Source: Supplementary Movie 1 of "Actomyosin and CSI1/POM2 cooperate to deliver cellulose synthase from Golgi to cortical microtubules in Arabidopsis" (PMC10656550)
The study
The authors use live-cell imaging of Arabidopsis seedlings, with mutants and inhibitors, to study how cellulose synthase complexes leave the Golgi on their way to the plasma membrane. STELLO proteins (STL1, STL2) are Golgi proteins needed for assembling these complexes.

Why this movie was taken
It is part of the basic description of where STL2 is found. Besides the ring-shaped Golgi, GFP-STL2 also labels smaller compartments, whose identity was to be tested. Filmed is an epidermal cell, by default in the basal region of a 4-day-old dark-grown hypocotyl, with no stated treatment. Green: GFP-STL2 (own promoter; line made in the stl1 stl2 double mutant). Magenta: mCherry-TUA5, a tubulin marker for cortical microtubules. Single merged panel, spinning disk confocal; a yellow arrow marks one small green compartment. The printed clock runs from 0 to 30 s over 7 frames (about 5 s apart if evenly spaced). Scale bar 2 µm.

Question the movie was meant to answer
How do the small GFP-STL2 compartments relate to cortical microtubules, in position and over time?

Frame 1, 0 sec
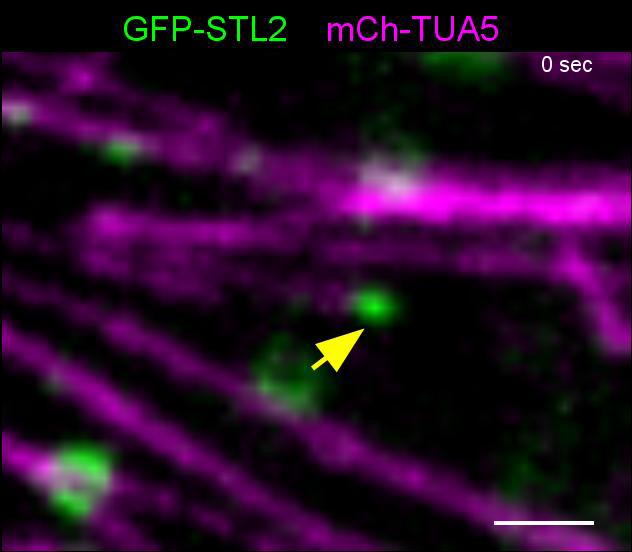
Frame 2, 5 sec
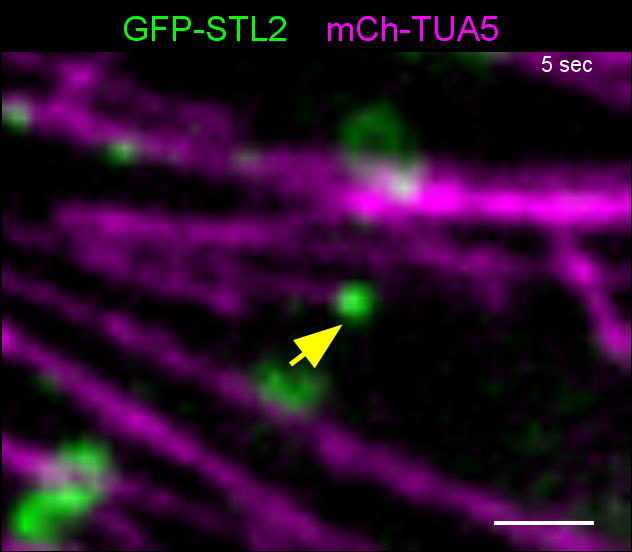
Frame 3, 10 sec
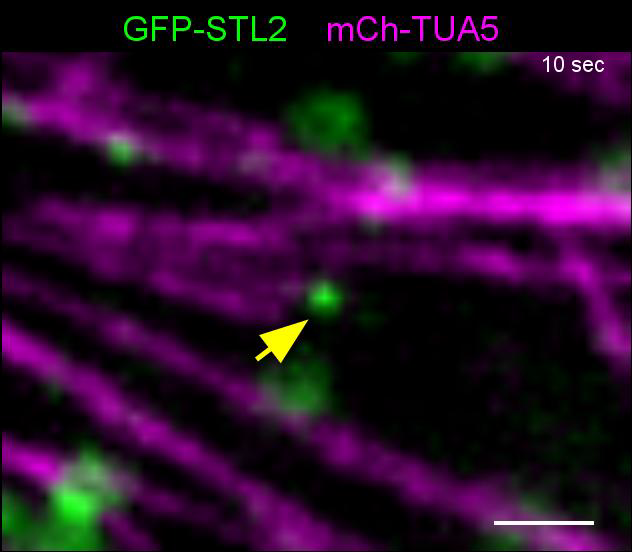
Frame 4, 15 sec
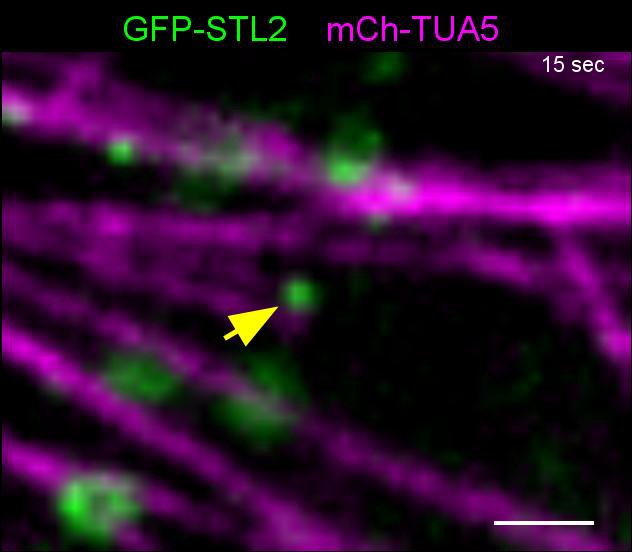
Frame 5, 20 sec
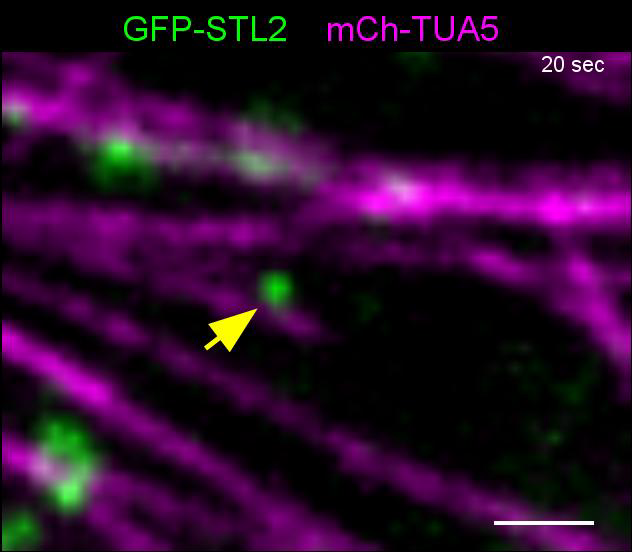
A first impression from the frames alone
An STL2 compartment stays at the end of a shortening microtubule for about 3.6 µm. Seen: the compartment takes six steps in one general direction (about 0.4-0.9 µm per 5 s). Tubulin lies ahead of it and almost none lies directly behind it on its track. The TUA5 edge retreats a little over 3 µm with it. Known: SmaCCs/MASCs can move with depolymerising cortical microtubules. Inference: an STL2-bearing compartment has the same coupling, so a Golgi assembly factor may be present on a post-Golgi-like or Golgi-derived carrier. The match is loosest at 15-20 s, where the strand is faint, and actin is unlabelled.

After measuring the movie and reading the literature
Small STELLO2 compartment rides a shrinking microtubule end
In one plant cell, one small compartment carrying the Golgi protein STELLO2 stays at the end of a shrinking microtubule for 3.6 micrometres over 30 seconds, which is exactly what the source paper made this movie to show.

Compartments that carry cellulose synthase are known to ride the ends of shrinking cortical microtubules. The reader proposed that a compartment carrying STELLO2, a Golgi protein needed to assemble cellulose synthase, does the same. In this one event it does, and the source paper says so.

The cause cannot be tested here. No movie perturbs microtubules or actin during such an event, and actin is unlabelled. What follows is about co-movement in one compartment of one cell.

The compartment moves 3.6 µm in 30 s, nearly straight, at 7.2 µm/min. The tubulin edge on its track retreats at 7.2-7.5 µm/min at three thresholds. In all seven frames the track is labelled ahead and dark behind (39-70 against 1-7 grey levels). Moving the same path to 553 other, overlapping places in the field never gives the same pattern. Drift is negligible and brightness stable.

Some measurements are weaker. Step by step, compartment and edge correlate at only 0.10 to 0.53, and the gap reaches 0.62 µm at the highest threshold, in frame 5, where the edge is faint. Sampling is too coarse to show that each movement of the end carries the compartment.

The reader's description needs one correction. A second strand about 0.6 µm below the track extends in the opposite direction at 6.5 µm/min and passes the compartment between 10 and 15 s. There is then tubulin behind the compartment, just off its path. This probably explains the loose match the reader noticed. It does not refute shrinkage, and it does not show that the compartment prefers shrinking ends: staying on its own microtubule would look the same.

The best explanation is coupling to one depolymerising microtubule, about 85% likely. The main rival is actin-driven movement beside a retreating edge. Three other movies with tubulin, actin and STELLO2 show Golgi tails but no second end-tracking event.

The paper states the result in its text, titles the movie with it, and shows this field in Fig. 1d with a kymograph in Fig. 1e. It also draws the reader's inference, adding CesA6 colocalisation and a Golgi origin, and notes that STELLO2 is absent from isoxaben-induced compartments. End tracking of such compartments is credited to earlier papers; those I tried to open were not readable.

A side note: the kymograph is labelled 200 s yet appears by eye to cover less distance than this 30 s movie. It may show another interval, or its label may be wrong.

The finding is real, correctly read and already reported, so interest is low.

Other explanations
1. Actin/myosin transport beside a retreating edge, about 9%. For: actin is unlabelled here; actin lies near microtubules in Movies 7-9; weak step correlation. Against: the mean speeds match and the compartment is at the edge in every frame.
2. Transport along an intact microtubule, about 3%. For: very dim tubulin could be clipped by display scaling. Against: 1-7 grey levels behind against 39-70 ahead on the track, 7/7 frames.
3. Focus change or bleaching giving a false retreat, about 2%. Against: no drift, stable channel means, and a strand 0.57 µm away gains length at the same time.
4. Colour-compression artefact, about 1%. For: magenta is visibly corrupted under the bright dot and arrow. Against: it cannot clear the 3 µm of track behind.

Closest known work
PMC10656550 (source, opened): same event and same interpretation. It also credits refs 32, 33 with showing that SmaCCs/MASCs move with depolymerising microtubule ends. Nothing in the reader's finding is left as new.
PMC4906169 (STELLO 2016, opened): STELLO as Golgi proteins; the passages found mention SmaCCs/MASCs only as background and no STELLO end tracking.
Not readable here: PMC2685615 (Crowell 2009), PMC3289571 (Bringmann 2012). Gutierrez 2009 was not found by search; recalled as an original end-tracking report, not checked.

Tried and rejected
Drift, brightness change and colour artefact as causes. First tracking failed in frame 4 and was redone. Displaced tracks as a chance explanation: 0 of 553 match. Repeats in Movies 7-9: none. The strand behind the compartment in frames 5-7 as a refutation of shrinkage: it is separate, offset and advancing. Unreported end tracking: it is in the movie title and Fig. 1d,e.
Could not be run: stabilised or depolymerised microtubules, actin disruption, actin or CESA label in this event, other end-tracking events.

